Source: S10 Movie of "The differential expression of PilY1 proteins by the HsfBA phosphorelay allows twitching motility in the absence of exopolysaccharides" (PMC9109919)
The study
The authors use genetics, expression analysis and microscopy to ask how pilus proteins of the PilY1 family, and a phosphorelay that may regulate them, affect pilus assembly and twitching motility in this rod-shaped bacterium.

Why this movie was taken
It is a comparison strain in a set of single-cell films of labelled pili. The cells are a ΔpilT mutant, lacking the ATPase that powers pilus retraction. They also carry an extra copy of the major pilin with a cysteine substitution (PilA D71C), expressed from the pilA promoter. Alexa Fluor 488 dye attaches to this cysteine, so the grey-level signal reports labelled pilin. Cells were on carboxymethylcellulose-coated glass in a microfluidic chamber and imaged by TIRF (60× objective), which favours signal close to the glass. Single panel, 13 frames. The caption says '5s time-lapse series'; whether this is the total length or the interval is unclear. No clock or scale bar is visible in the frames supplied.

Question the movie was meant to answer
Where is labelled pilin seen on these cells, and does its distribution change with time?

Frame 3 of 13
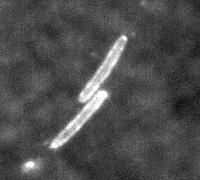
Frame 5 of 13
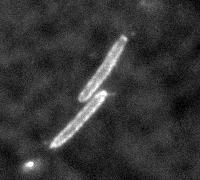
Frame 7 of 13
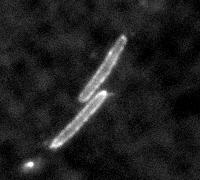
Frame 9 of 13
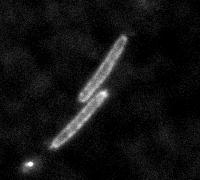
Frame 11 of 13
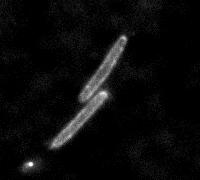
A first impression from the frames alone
Candidate pilus holds one direction for several frames, fans out once, then is lost without steady shortening. Seen: the pole becomes pointed in frame 4. A thin filament then leaves it at an angle to the cell axis, pointing away from the neighbour, with nearly the same direction in frames 5 to 7. It is a faint fan in frame 8 and absent in frame 9. Established: a filament shorter than a cell width that pivots freely at its base should reorient quickly in water, probably well within one frame interval. Inference: steady direction followed by a fan suggests the distal part was pinned to the glass or held by flow, then released. In a cell lacking PilT this would be attachment and detachment without a powered pull, distinct from simple waving. Frame 8 looks slightly softer overall, but outlines are crisp again in frame 11 without the filament, so a lasting focus change is not the whole explanation. Breakage, bleaching or a fast PilT-independent retraction between frames remain possible.

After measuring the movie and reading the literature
Short-lived pilus on a cell lacking PilT
On one of two bacteria lacking the main pilus-retraction motor, a very short labelled filament at one cell tip points the same way for four frames and is then gone while the cell stays put; a slight blur at the moment of loss leaves it undecided whether it tilted away, broke off or was pulled in.

Myxococcus pulls itself along by extending and retracting pili at a cell pole. This strain lacks PilT, the main retraction motor, so a pilus that comes and goes deserves a check. The evidence is one event, at one of four poles, on one of two cells, in the only ΔpilT film. The tests that would settle the cause (depth, speed, known flow, ΔpilT ΔpilU) cannot be run here.

The filament is real. A narrow ridge of labelled pilin stands well above background in frames 5-8. It stays on the same one or two pixel rows, about 50 degrees from the cell axis. It is gone by frame 9: copies of it, scaled to cell brightness and added to frames 9-11, are easily detected. The cell moves by at most a quarter pixel.

The fan is not supported. Beyond the pole the filament is as narrow in frame 8 as before; the broad pole edge of frame 8 is also there in frame 9, without a filament.

Whether it shortened is undecided. The tip estimate goes 116.7, 114.7, 114.0, 110.4 in frames 6-9 and distal signal 32, 18, 11, 8. But both cells blur slightly in frames 8-9, and two other faint objects weaken. Only the first drop precedes most of that blur, and it is under two standard errors. Blur alone is unlikely to explain the loss, because frame 10 is about as sharp as frame 7 and the filament has not returned.

Steady direction is compatible with pinning to the glass but does not show it. The visible part is only 5-7 pixels, and a similarly steady filament appears on one cell in S8, a strain reported to extend and retract pili.

I favour a short pilus close to the glass that tilts or detaches out of the TIRF field (about 0.45). PilT-independent retraction (0.18), breakage (0.15) and a focus change (0.12) remain open. M. xanthus pilT mutants are reported to keep fast, low-force retraction, possibly through PilU, the nearest result I opened.

The paper describes ΔpilT pili as a single bright polar cluster, and Fig 7E shows that; no ΔpilT filament is mentioned. What is left as new is small: one short-lived filament in the paper's own reference movie. It does not challenge the motility conclusions.

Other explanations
1. PilT-independent retraction (PilU, another paralogue or spontaneous), 0.18. For: tip trend inward over frames 6-9; M. xanthus pilT mutants are reported to keep high-velocity, low-force retraction. Against: the trend is confounded by blur and under 2 sigma before it; reported events are fast; no cell displacement.
2. Breakage or shedding between frames 8 and 9, 0.15. For: largest single drop in total (1.77 to 0.70). Against: no fragment noticed, but none would be seen if it left the field.
3. Focus or TIRF-angle change as the main cause, 0.12. For: both cells less sharp in frames 8-9, side spot and lower-left protrusion weaken. Against: sharpness recovers by frame 10 and the filament does not return; the upper-pole spot does not drop (17, 18, 23, 20 in frames 7-10).
4. Photobleaching alone, 0.04. Against: cell contrast is 111, 119, 108, 116 in frames 6-9 while distal signal falls fourfold.
5. Flow alignment, debris or other, 0.06. Flow is unknown; protrusions at other poles point up-right and left (by eye), so no common direction.

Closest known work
Nearest opened: PMC13584747, M. xanthus PilU. It states, citing earlier work, that pilT mutants still generate high-velocity, low-force retraction and proposes PilU. Same: residual pilus dynamics in ΔpilT M. xanthus. Differs: the passages read concern force, motility and localisation, not labelled filaments in ΔpilT. Left as new: one visible labelled ΔpilT filament that appears and disappears, mechanism open.
PMC7668184 (opened): same label, CMC and TIRF; extension and retraction shown; no labelled ΔpilT filaments in the passages read.
PMC9815625 (opened): Vibrio MSHA pili; summarises motor-independent retraction in some T4aP; depleting PilT did not remove MSHA pili.
PMC11868832 (opened): P. aeruginosa ΔpilU pilus imaging; my search words returned only references, so no comparison made.
PMC6762196, PMC6821130: not opened, abstracts only.
PMC8617508 and PMC2715717: not in the open collection.

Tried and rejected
Fan in frame 8: no broadening beyond the pole; broadening at the pole edge persists in frame 9 without the filament. My own earlier reading of a clear graded shortening: withdrawn to undecided after the focus control. Clipping or bleaching hiding the filament: rejected by injection. Blur as sole cause: unlikely because frame 10 is sharp again without it. Drift: about 0.3 px or less per frame. Repeated frames: none. Not used: arc scan centred off the pole; angular z-scores inflated by zero background in frames 10-13. Filament lifetimes were not quantified across S7-S9 because cells move; those comparisons are by eye.

